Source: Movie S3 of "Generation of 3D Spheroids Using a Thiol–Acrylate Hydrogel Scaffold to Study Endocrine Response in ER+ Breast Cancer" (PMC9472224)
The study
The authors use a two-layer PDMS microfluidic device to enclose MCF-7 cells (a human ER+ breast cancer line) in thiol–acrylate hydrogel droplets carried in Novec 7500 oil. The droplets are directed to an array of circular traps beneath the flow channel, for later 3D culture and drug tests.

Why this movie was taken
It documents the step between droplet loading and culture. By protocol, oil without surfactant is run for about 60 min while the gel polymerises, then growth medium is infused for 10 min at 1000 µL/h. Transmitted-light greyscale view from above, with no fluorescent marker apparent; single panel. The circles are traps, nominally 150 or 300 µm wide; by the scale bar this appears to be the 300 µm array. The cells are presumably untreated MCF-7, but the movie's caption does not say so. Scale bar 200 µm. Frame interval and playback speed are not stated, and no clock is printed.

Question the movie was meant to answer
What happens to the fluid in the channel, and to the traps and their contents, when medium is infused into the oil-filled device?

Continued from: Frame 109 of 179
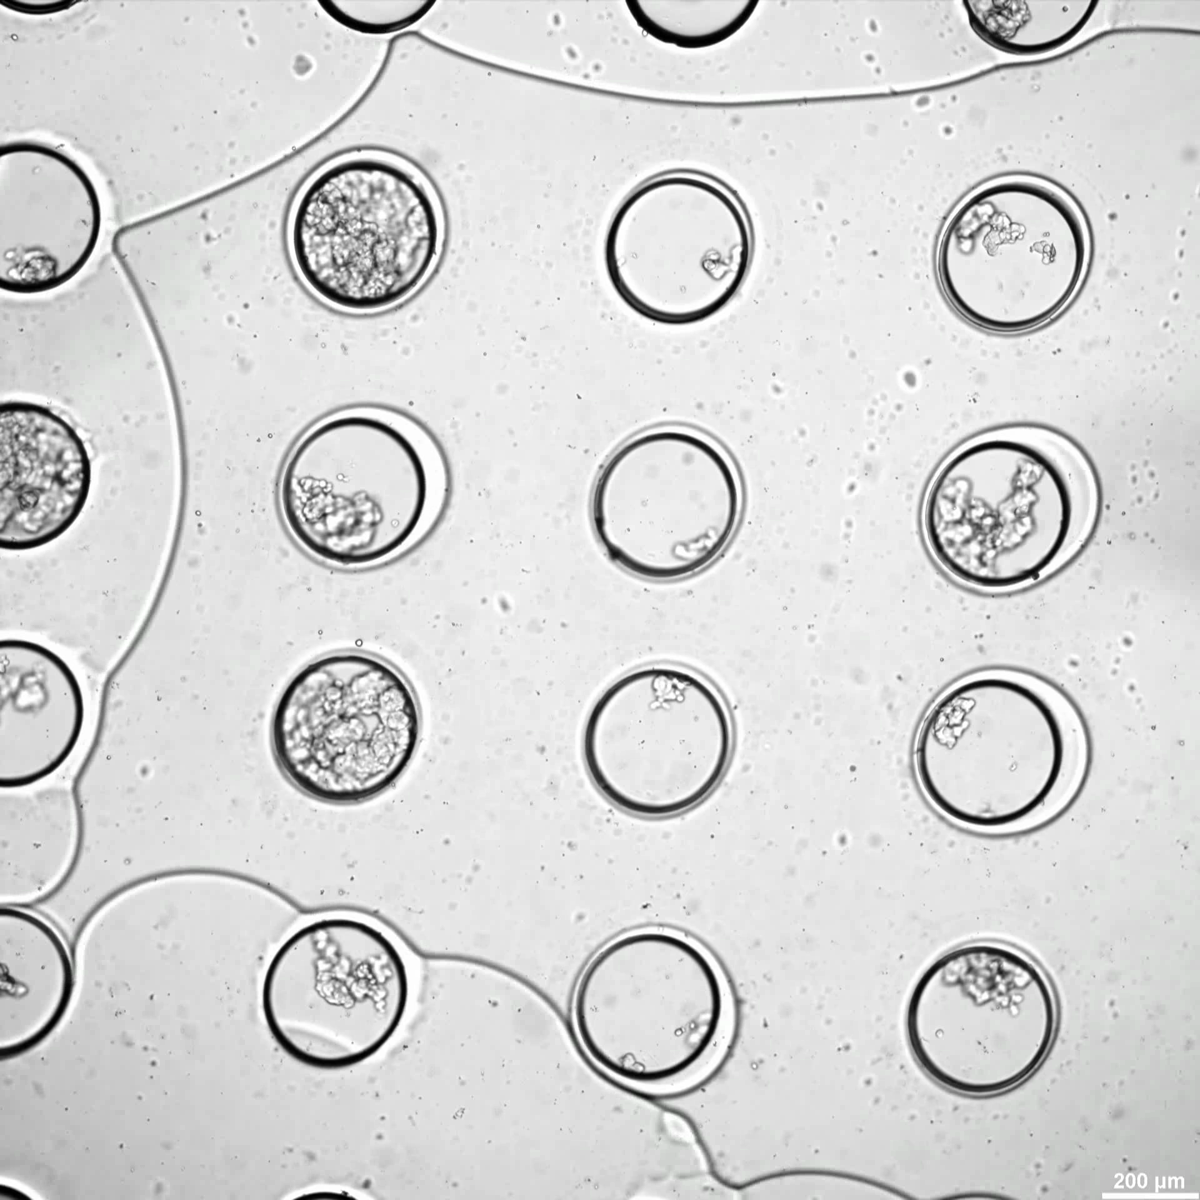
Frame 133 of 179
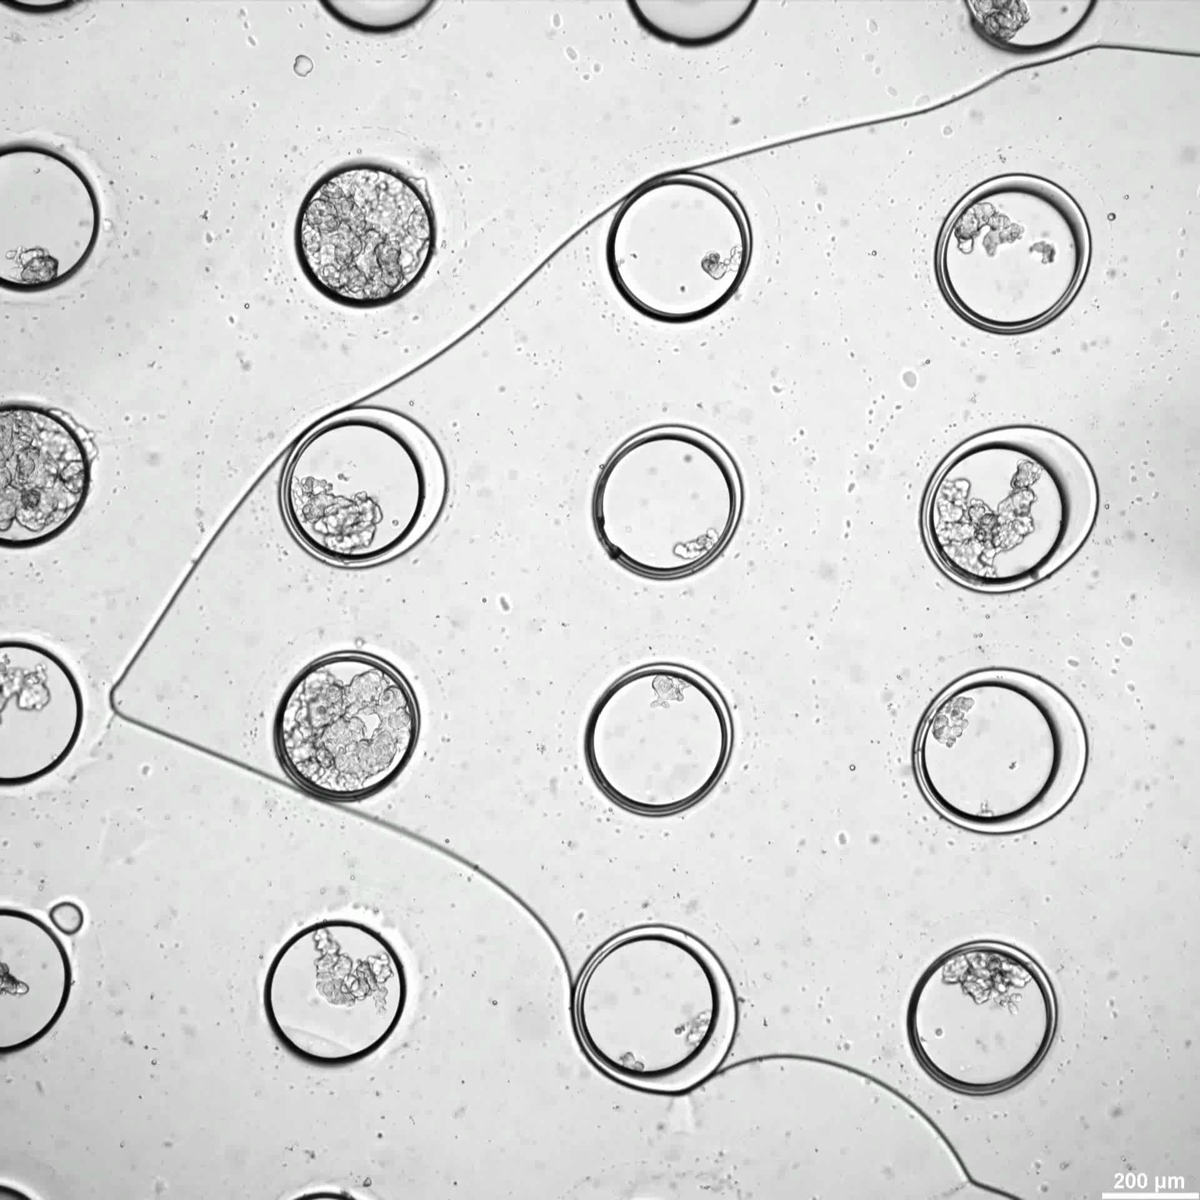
Medium has confined the remaining oil to a wedge whose tip is held by one droplet in the nearest column. The anchor judged near failure did release first. The front then left its top-row attachment, wrapped the next column's packed droplet and cleared it, while later movement toward the droplets beyond was slower. Below, the fourth-row anchor let go and left a small bead that rounded up beside the trap, probably oil pinched off from the narrowing tail. The neighbouring clump-bearing droplet narrowed its contact to a cusp and released last, letting the front jump to the second packed droplet. This repeated sequence supports trap-to-trap loading.

The satellite ahead of the lower front lost its outline after the front passed, consistent with aqueous fluid joining medium.

MCF-7 cells in both newly freed droplets, one packed and one with a clump, kept their arrangement. Even wall-to-wall loading therefore withstood passage; the finer cell texture reflects refocusing.

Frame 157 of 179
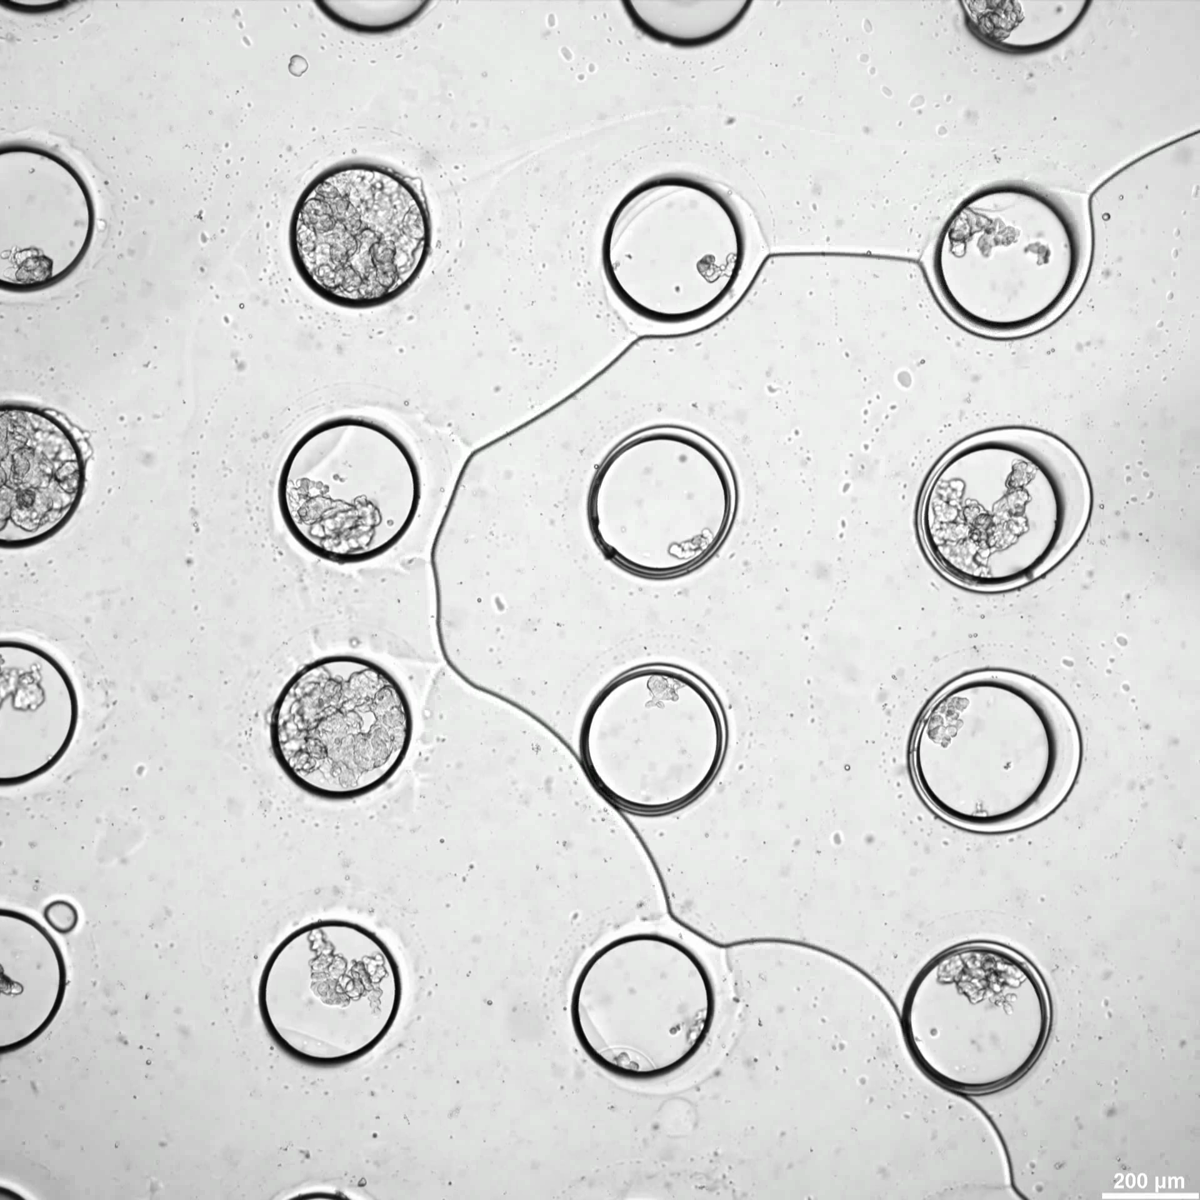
The medium front collapses the oil wedge quickly, then slows as a new set of droplets catches it. Its lower edge goes first: within one image step it passes around the second packed droplet from below and over the sparsely filled droplet beside it, while the wedge tip is still held. Only then does the tip let go, and its blurred, recoiling interface sweeps past the packed droplet and around the clump-bearing one above. The tip's retreat takes the front over 500 µm into the oil, but only slower creep follows there. Release of stored pressure and tension, then renewed pinning, would explain the two speeds.

Along the upper edge, the front wraps one sparsely filled droplet, leaves its top-row anchor, and late in the interval captures the next droplet, which now has medium above and oil below.

Pale webs span the swept rims and the front. They are probably thin oil films or stretched edges of gel overhanging the trap. A new curved line inside the clump-bearing trap persists, again fitting a gel edge or retained film.

The MCF-7 clumps in the newly swept traps, packed or sparse, stay within about 5 µm of their places, so the fast recoil did not dislodge them. Viability remains untested.

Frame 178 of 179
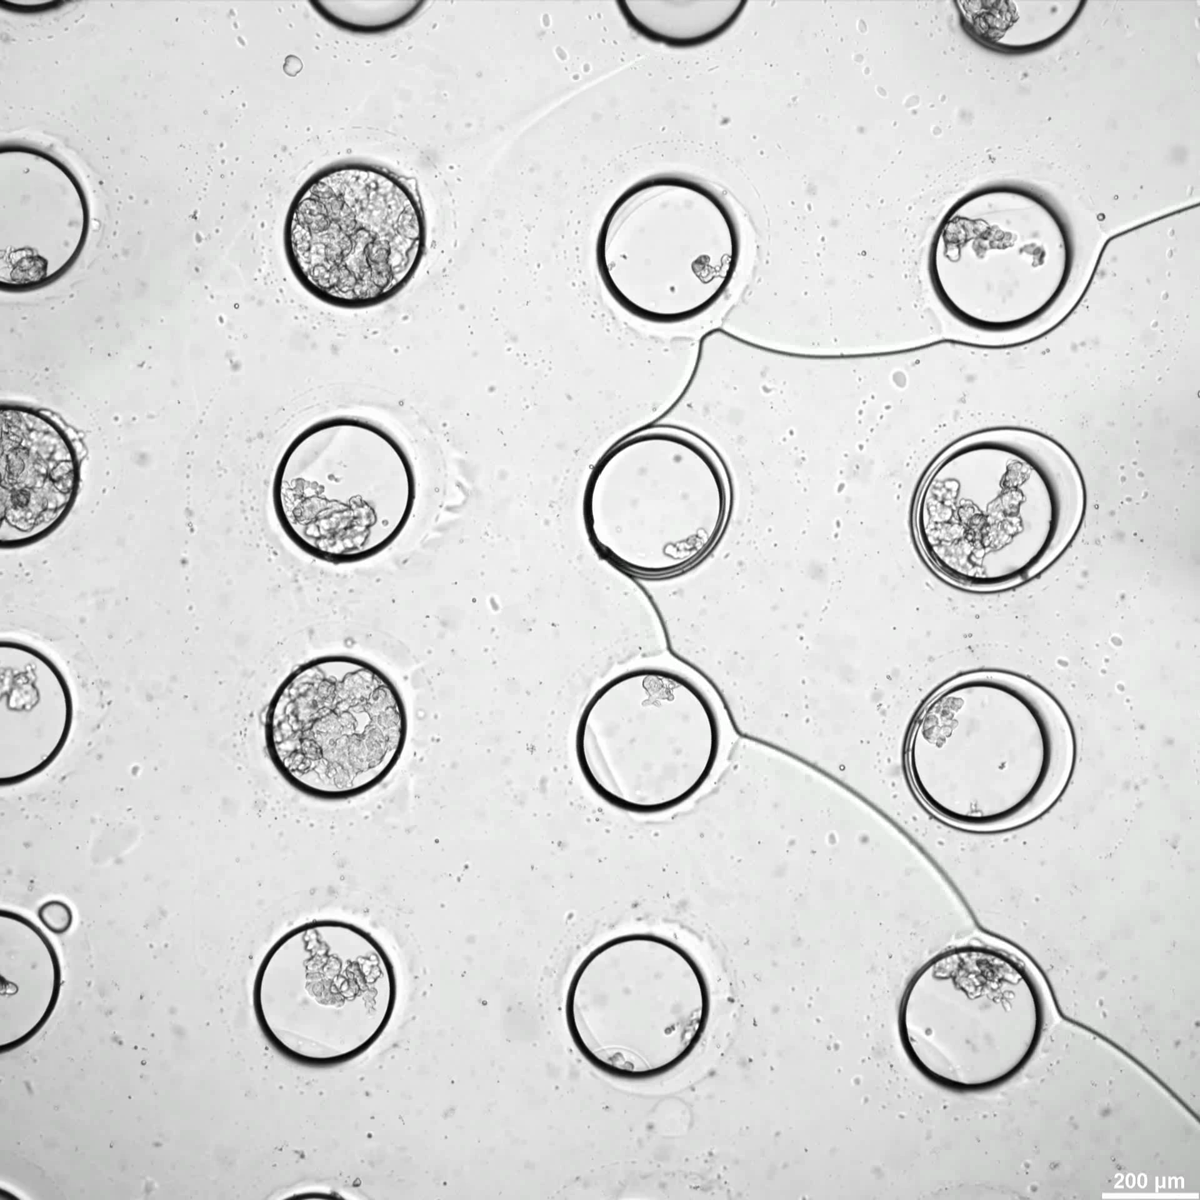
Medium strips the oil from several more droplets, again through local releases separated by creep. The front first leaves the packed droplet, then captures the clump-bearing droplet low in the next column, and next wraps the sparsely filled one diagonally above it. The trap below that one, swept earlier but still anchoring the line, then lets go, so the front runs straight between the two newly wrapped droplets. Only then does the long-held contact on the earlier clump-bearing droplet, narrowed to a cusp, release. The front jumps roughly 250 µm to the next droplet, which now has medium behind and oil ahead. In the top row another contact has narrowed nearly to a cusp but still holds.

Both newly wrapped traps acquire a curved internal line that stays put, favouring exposed gel edges. Ragged flakes left at the released cusp look more like torn gel than oil, which should round up.

No MCF-7 clump leaves its trap; slight outline changes in the partly swept top-row droplet could be focus or small gel movement. Several droplets remain in oil, so exchange is incomplete, and later washout and viability remain untested.

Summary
MCF-7 cells sit as clumps in gel droplets held in wells, while a shared channel changes from fluorinated oil to medium. Times are frame numbers, since no interval is known, and about half of the frames repeat the one before, so speeds cannot be read from them. The first field (frame 1) was probably already in medium: its droplets lack outer rims and show faint overhanging edges and internal arcs like those in swept traps. The stage then moved, and a front came into view by frame 20. It held on the droplets until about frame 28, then released them in sequence (31–34), wrapped a column by 58, and closed around the remaining oil by 74. From 80 to 178 it alternated between pinning, slow creep around rims and jumps of roughly 100–500 µm. Stored pressure and interfacial tension probably drove the jumps, each lost anchor loading its neighbours. Tracked clumps kept their arrangement within their wells. Several droplets remained in oil at 178.

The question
The movie answers this partly. It clearly shows one fluid displacing another by trap-to-trap pinning and release (frames 28–34, 58–74, 109–178). The advancing fluid is probably medium: swept droplets lose their outer outlines, as expected if medium and gel match optically, while droplets ahead keep clear outer rims (74, 178), like the droplets in oil in the loading movie. No dye confirms it. Cells and gels stay trapped as the front passes, in both packed and sparse droplets: measured clumps stay within about 5 µm of their places relative to the well rim (122 versus 178). Their fine outlines do change at passage more than in unswept droplets, which could be optics or small gel movement, and flakes, webs and internal arcs suggest some gel edges tear or separate. The movie does not show complete exchange, real speed, nutrient entry, later washout or viability.

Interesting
1. Cells lie beyond the well rim in some droplets, including two in frame 1 and a packed one in 178. They may occupy gel overhanging the well, where shear and nutrient supply differ. I am fairly sure of the overhang, but not whether the front displaced any cells. Confocal z-stacks of labelled cells and gel, before and after exchange, would tell.

2. Neighbouring droplets meet medium at different times, and some face both fluids for a while. MCF-7 cells could therefore start culture with different stress histories. The staggering is clear; a cellular effect is speculative. Each droplet's exchange time could be compared with later viability, stress reporters and drug response.

3. Loads range from wall-to-wall packing to small clumps against the wall. Clumping before gelation is likely, since the loading movie shows grouped cells in droplets still in oil, and dense droplets may develop oxygen or nutrient gradients, confounding drug tests. Uneven loading is certain; gradients are a guess. Filtered single-cell suspensions, cell counts and hypoxia probes would test both.

